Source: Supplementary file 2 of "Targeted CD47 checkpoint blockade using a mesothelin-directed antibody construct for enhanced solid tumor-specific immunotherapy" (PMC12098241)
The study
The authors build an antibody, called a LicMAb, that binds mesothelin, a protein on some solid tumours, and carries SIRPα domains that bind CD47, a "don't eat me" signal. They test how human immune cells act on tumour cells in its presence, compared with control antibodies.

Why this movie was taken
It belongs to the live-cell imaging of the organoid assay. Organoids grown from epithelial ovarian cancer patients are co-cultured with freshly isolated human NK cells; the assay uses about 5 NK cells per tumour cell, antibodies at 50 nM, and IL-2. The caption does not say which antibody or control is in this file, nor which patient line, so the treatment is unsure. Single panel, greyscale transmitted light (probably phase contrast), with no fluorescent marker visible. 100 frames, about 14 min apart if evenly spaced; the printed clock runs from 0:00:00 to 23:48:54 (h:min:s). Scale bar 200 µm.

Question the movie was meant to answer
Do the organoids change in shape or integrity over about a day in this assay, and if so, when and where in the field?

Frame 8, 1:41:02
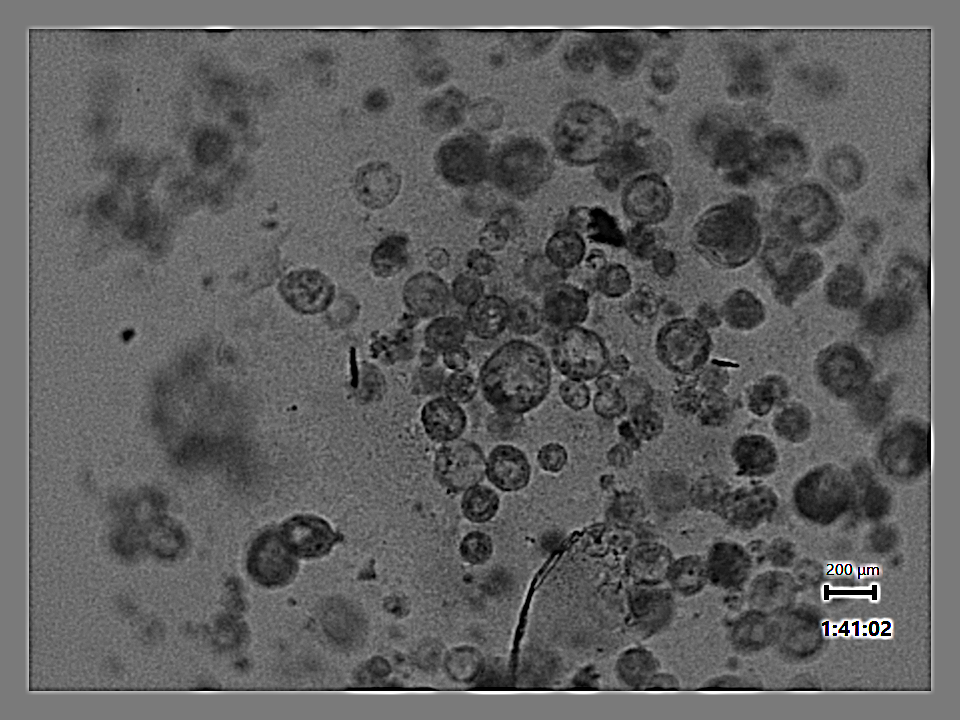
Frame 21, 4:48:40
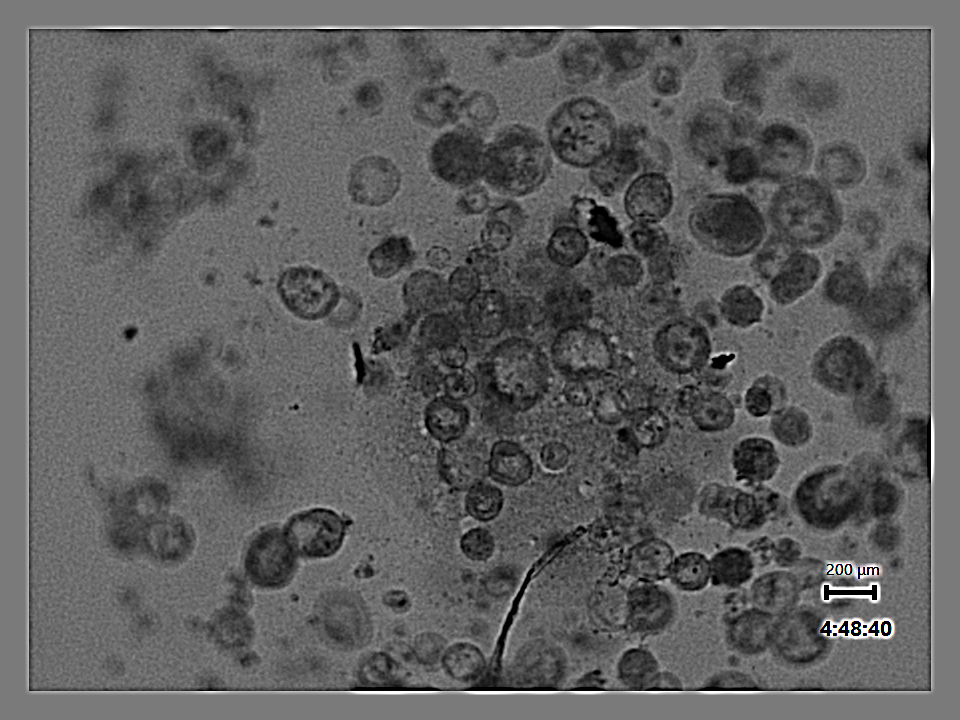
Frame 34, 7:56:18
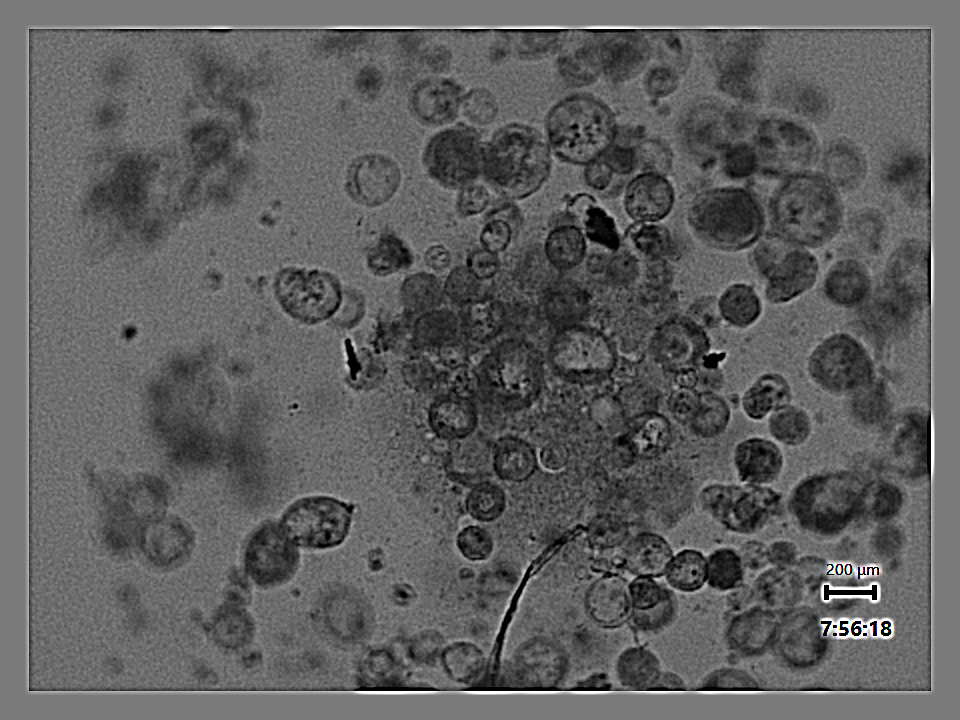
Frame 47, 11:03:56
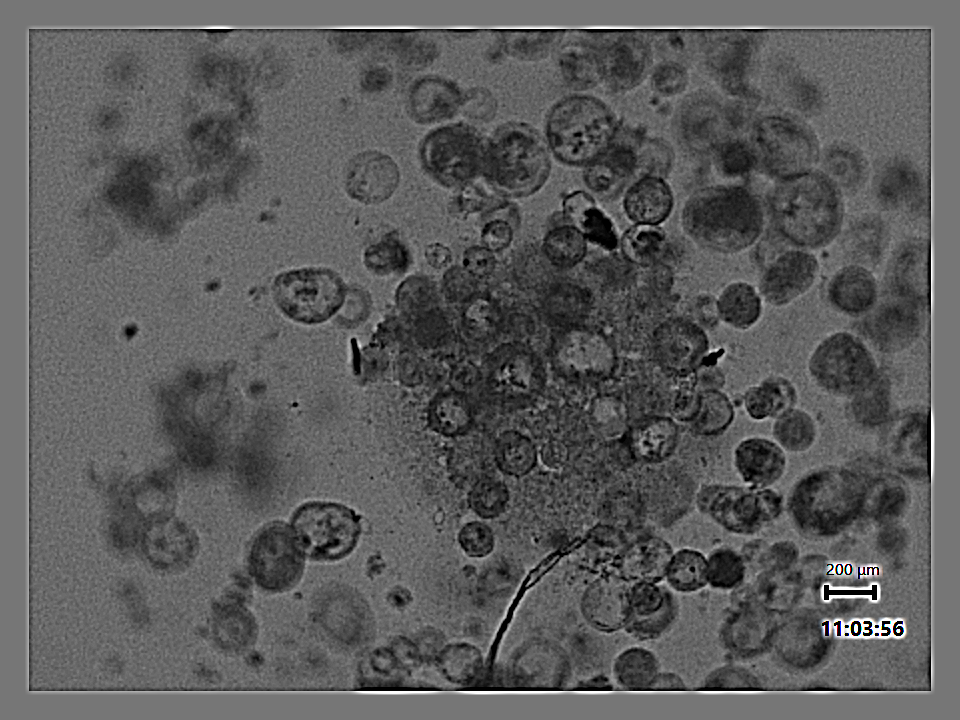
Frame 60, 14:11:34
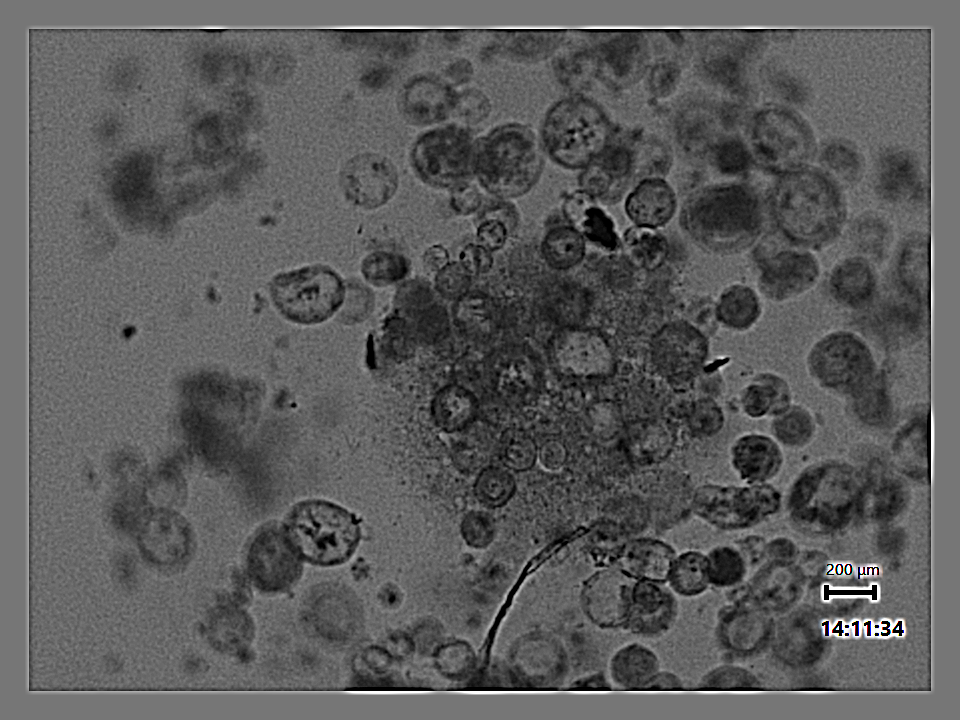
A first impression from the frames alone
Neighbouring hollow organoids in the same granular layer have opposite fates. Seen: the larger organoid loses its crisp rim by about 3:20, its pale interior shrinks over hours, and it is gone by about 15:09. Its immediate neighbour widens, keeps a pale lumen and still has a visible rim at 23:48. Established: perforin/granzyme killing depends on contact and on target ligands, so neighbours can differ. Inference: the tumour cells may differ in mesothelin, CD47, HLA class I or NK coverage, or an early small wall breach may have committed one organoid to slow collapse. One organoid sinking below focus would look similar. This is the best within-field comparison, because medium and drug are shared.

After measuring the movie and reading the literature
One hollow organoid of eight keeps its centre
Among eight tracked pale-centred tumour organoids in one patch of presumed immune cells, only one kept its clear centre all day, while its neighbour lost its centre and was covered by, or drawn into, a dark clump, for reasons this film cannot show.

Two hollow organoids sit side by side in the granular centre of this well. What the first reader saw is there. The pale interior of the larger one, A, shrinks from roughly 17,600 to 3,900 square micrometres in 13 h and is absent by about 15 h. That of its neighbour B increases from about 12,700 to 23,000 and is still present at the end. Early areas are rough, because the threshold also catches thin granular layer outside organoids, but three thresholds, kymographs and images agree on direction. B becomes wider, without a steady gain in height.

Two parts of the account need narrowing. First, A is not shown to be destroyed. It keeps a round outline with a thick wall at 10-12 h, then loses contrast within about an hour, and dark material that also overruns its neighbours stands in its place and compacts. It was covered or drawn in. Second, these are not two balanced fates. Of nine organoids I tracked, eight had a pale core at some time and seven lost it; B alone kept it. The sample was chosen by eye, and two of the seven are weak cases.

I first thought that position explained the difference, A lying where the dark mass spread and B beyond it. The census went against this. C, G and H darkened 200-545 µm from the mass, while B survived at 100-233 µm. A's lumen also began to shrink hours before the mass arrived. Outside the zone, two of six organoids clearly enlarged and three hardly changed, so general swelling explains B's widening only possibly. Late loss of sharpness outside the zone may add to late darkening.

The cause is therefore untested. Without a death dye, z-stack, labelled NK cells or antigen stain, wall integrity, NK attack, depth in the well and tumour-intrinsic differences all remain open. In the one other usable film I saw no hollow survivor inside the zone; the third film is too short.

The source paper describes disintegration in general and shows, in Fig. 6b, a dark central mass in every NK-containing condition, so the clump does not identify the treatment. The passages read do not compare single organoids. Unequal killing of single organoids in one patient culture is published for engineered T cells, with stable clonal differences (PMC9849137). What is left as new is one label-free pair in an NK and ovarian organoid culture, of modest interest.

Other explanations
(a) Tumour-intrinsic difference (mesothelin, CD47, HLA class I), the first reader's reading: about 12%. For: clonal differences in immune killing within a patient line are published (PMC9849137). Against: nothing here measures it; source text calls mesothelin high overall in the respective organoid.
(b) Different NK coverage or early wall breach: about 23%; (a) and (b) together make the 35% above. For: A's wall thickens inward before the mass arrives. Against: NK cells are unlabelled, no breach or fragments seen.
(c) Position in the well or in depth: about 50% together (plane position about 25%, depth about 25%). For: A, D and J are overrun together. Against plane position: C, G and H, far from the mass, also darken. Against depth for A: lumen shrinks for hours first. Depth is not excluded for the last hour.
(d) General swelling of hollow organoids explains B's widening: possible. By eye 2 of 6 outside organoids (left, lower left) clearly enlarge between f1 and f90 and the top one slightly; three change little. One thin-walled organoid outside the zone in Supp. 4 enlarges. Not universal; focus change contributes to the left one.
(e) Global focus, drift, splice or illumination artefact: under 3% (frame difference 8.5-11.2 with no jump; outside sharpness steady at f57-f69). Outside sharpness does decline late (for example lower right 16.4 at f73 to 12.2 at f100), which may add to late darkening of C and G.

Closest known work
Nearest: PMC9849137 (BEHAV3D; opened). Single organoids of one patient culture differ in killing, unrelated to starting size, and subclones keep stable individual sensitivity. Same: organoids of one culture differ under shared immune cells. Differs: engineered T cells, breast organoids, 3D imaging with death dye. Left as new: only a label-free lumen record for one adjacent pair in an NK and ovarian organoid co-culture.
PMC10375290 (opened by keyword): NK cells plus ADCC antibodies on pancreatic, mostly cystic organoids, disintegration and between-patient differences; pooled caspase signal, and depth hampers focus.
PMC8771540 (opened by keyword): antigen level sets T-cell-engager killing of colon organoids, weak bystander killing.
PMC11850476 and PMC13563877 (abstracts only): label-free organoid tracking with immune cells.

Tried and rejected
Distance to the dark mass as the deciding factor: rejected as a full explanation by a check (C, G and H darken far away; B survives nearer than they are). 'All hollow organoids swell': narrowed to 2 of 6 clear outside cases in the main film. 'A is gone': replaced by covered or incorporated. Global focus or splice: rejected. Tracker limits: A's late radii shrink onto nothing inside the dark mass and the Out1 control was mis-centred; E and J positions in a check are fixed or interpolated, so their loss times are approximate, and F's late track wanders into the mass. Patch drift registration was unstable and the outside-left width measure is noisy; neither is relied on.

